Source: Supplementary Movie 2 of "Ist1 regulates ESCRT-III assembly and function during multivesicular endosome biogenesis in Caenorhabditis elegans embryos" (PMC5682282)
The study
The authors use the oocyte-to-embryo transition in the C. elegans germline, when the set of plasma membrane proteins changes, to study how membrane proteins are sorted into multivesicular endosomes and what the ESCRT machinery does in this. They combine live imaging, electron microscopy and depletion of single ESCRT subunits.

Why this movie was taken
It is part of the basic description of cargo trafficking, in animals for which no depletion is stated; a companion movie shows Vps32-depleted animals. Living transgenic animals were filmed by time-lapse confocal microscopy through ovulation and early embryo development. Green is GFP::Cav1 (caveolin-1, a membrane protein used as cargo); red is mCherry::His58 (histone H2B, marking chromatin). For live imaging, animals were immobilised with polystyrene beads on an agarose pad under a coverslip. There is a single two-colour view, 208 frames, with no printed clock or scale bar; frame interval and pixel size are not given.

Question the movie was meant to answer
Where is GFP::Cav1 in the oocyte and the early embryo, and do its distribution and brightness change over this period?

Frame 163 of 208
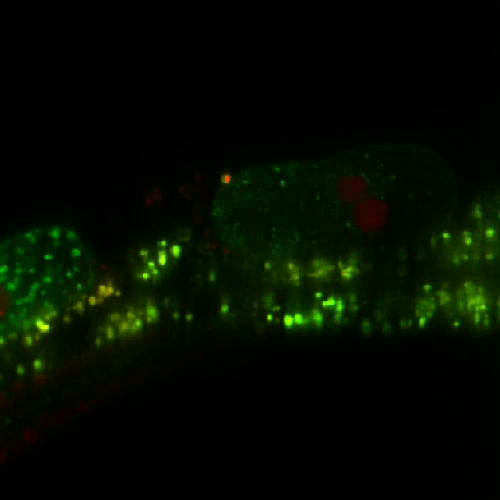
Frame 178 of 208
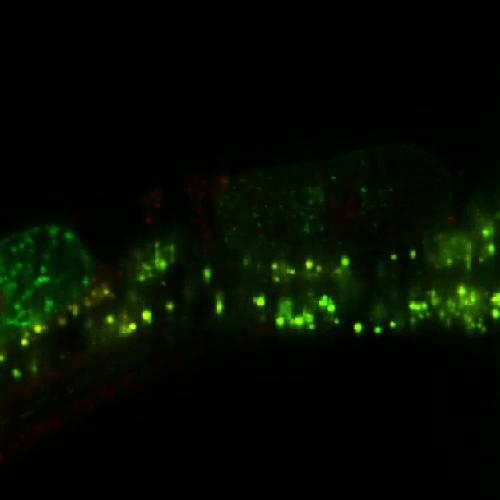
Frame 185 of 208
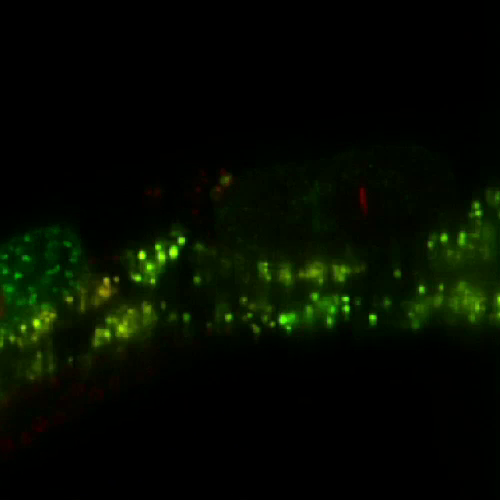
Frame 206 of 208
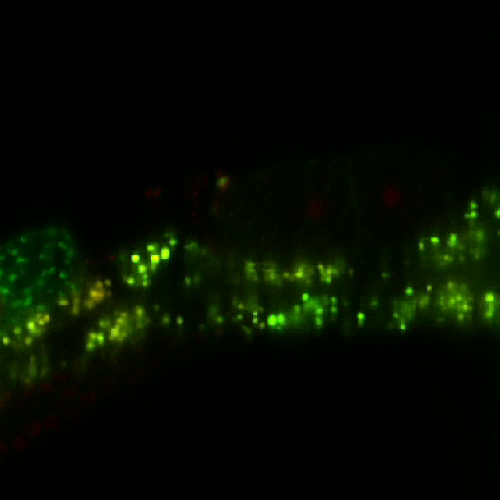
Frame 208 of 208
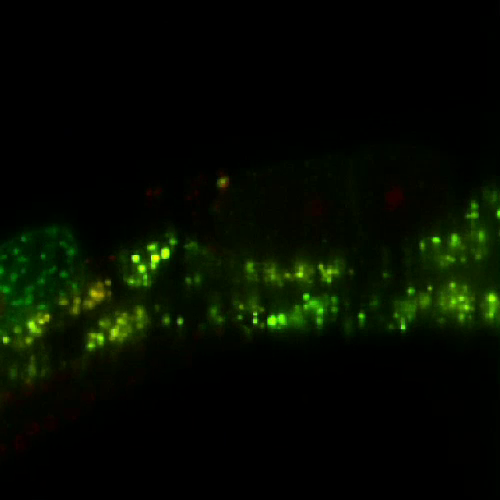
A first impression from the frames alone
The polar body keeps Cav1-channel signal after the embryo has cleared Cav1. Seen: a compact spot at the anterior edge shines in both channels while embryo Cav1 falls almost to background. In the last sampled frames it looks relatively stronger in the Cav1 channel than at 160-166, although focus also varies. Pronuclei and the metaphase plate give no matching Cav1-channel signal, so histone bleed-through is unlikely. Inference: Cav1 sealed into the polar body may escape degradation because it received too little of the endolysosomal or ubiquitin machinery, making it a natural control cell in the same eggshell. Autofluorescence of a dying cell is a serious alternative.

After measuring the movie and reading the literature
First polar body appears to keep Cav1
In one filmed worm embryo, the tiny first cell cast off during egg meiosis stayed bright in the Cav1 channel while the embryo itself lost that membrane protein, although its own natural glow has not been ruled out.

The decisive test, an animal without GFP, is not in the available data, and only one embryo could be followed with a chromatin marker. Within those limits the first reader's observation is correct.

After ovulation the C. elegans zygote delivers Cav1 to its surface, takes it back in and destroys it. In this embryo (1 of 1) a body at the anterior edge keeps local green at medians of 83-104 from pronuclear stages to after mitosis, apart from a focus loss at frames 171-182, while mean embryo green falls from 33 to 8. At frame 208 it peaks at 132 against an embryo mean of 7. The value varies with focus and drifts down within frames 158-170, so it is persistent rather than strictly constant.

It is not histone bleed-through. Meiotic chromosomes, pronuclei and the metaphase plate lie below the surrounding green, and in frames 196-208 green is about equal to or above unsaturated red. The apparent late gain in green relative to red comes from the red losing focus, not from accumulation.

The movie suggests why the body is loaded. At frames 99-106, when the first meiotic division separates chromosomes, Cav1 covers the cortex; the extruded chromatin then sits outside this green border. Exocytosis of CAV-1 vesicles at anaphase I, followed at once by endocytosis, is established. A second red body, probably the second polar body, has about one third of the first one's green in frames 184-192, yet still 2-2.5 times the nearby embryo. So it is a weaker case, not a negative one, and it may be less well focused.

Movie 3 shows one clear rimmed round body beside an embryo with GFP::Cav1 only. Its identity rests on shape and place, and Vps32 loss blocks clearance generally, so it cannot show selective retention. Movie 1 could not be used. No strict repeat exists.

The source paper prints the polar bodies in Fig. 1g without comment; the searched text and supplement text do not discuss retention. Supplementary figure images were not seen. The principle is known: a 2016 study used first-polar-body fluorescence as a reference to correct bleaching of NMY-2::GFP. What is left as new is a degraded membrane cargo and the first-to-second difference.

I judge genuine retention about 70% likely and autofluorescence about 22%. Lack of ubiquitin or endolysosomal machinery is untested; isolation from the zygote is enough. Next: histone-only animals, and z-scans of both polar bodies with Cav1, Rme2 and a neutral membrane marker.

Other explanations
Autofluorescence of a dying cell: about 22%, not excluded. For: no GFP-free control; the spot is yellow late, like gut granules (R/G about 0.47). Against: green is there soon after extrusion and does not build up (although early values are mixed with cortex); the second polar body is weaker; the Movie 3 body is rimmed.
Histone bleed-through: under 3%. Metaphase and meiotic chromatin add no green and late green is about equal to or above unsaturated red.
Overlying gut granule or sperm: under 5%. The spot moves with the polar-body chromatin, and spermathecal sperm nuclei away from the cortex have green of only about 3-13.
Focus or display scaling: explains the dip at 171-182 and the changing green/red ratio, not a persistent body while the embryo falls about fourfold; oocyte green stays 94-104 from frame 120 on.
Persistent GFP cut from Cav1 inside the polar body: cannot be excluded and is within the 70%.

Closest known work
Nearest: PMC5087666 (opened at passages): uses first-polar-body fluorescence in NMY-2::GFP embryos as an internal control to correct photobleaching, and states that released extracellular structures escape ZF1-mediated degradation. Same: the first polar body as a non-degrading reference cell. Left as new: a maternal endolysosomal membrane cargo rather than a cytoskeletal protein, and a first-versus-second polar body difference (1 embryo).
PMC11581207 (opened at passages): second polar body with membrane and histone markers, engulfed and broken down; no maternal cargo.
PMC5603424 (opened at passages): first polar body lies in the extra-embryonic matrix, second inside the permeability barrier; CAV-1 vesicles exocytosed at anaphase I, finishing before the first polar body forms.
PMC10817901 (opened at passages): CAV-1, RME-2 and CHS-1 degraded after fertilisation, CAV-1 delayed in marc-3; polar body only as an abbreviation in the retrieved text.
PMC7520124 (opened at passages): endogenous CAV-1::GFP no longer detected by meiosis II; no polar body mention found. This also warns that retention here may belong to the overexpressed transgene.

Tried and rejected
First box measurement used a wrong region because thumbnails were cropped (discarded). A check pronuclear rows discarded (gut granules in box), redone; oocyte red/green there is contaminated by gut. The claim that Cav1 signal rises late relative to 160-166 is rejected: red drops with focus. Movie 1 bright patches between embryos were not accepted as polar bodies. The colour ratio to gut autofluorescence does not decide, since the polar body also has genuine mCherry. Calling the second polar body a negative control was rejected: its green is still 2-2.5 times the embryo.

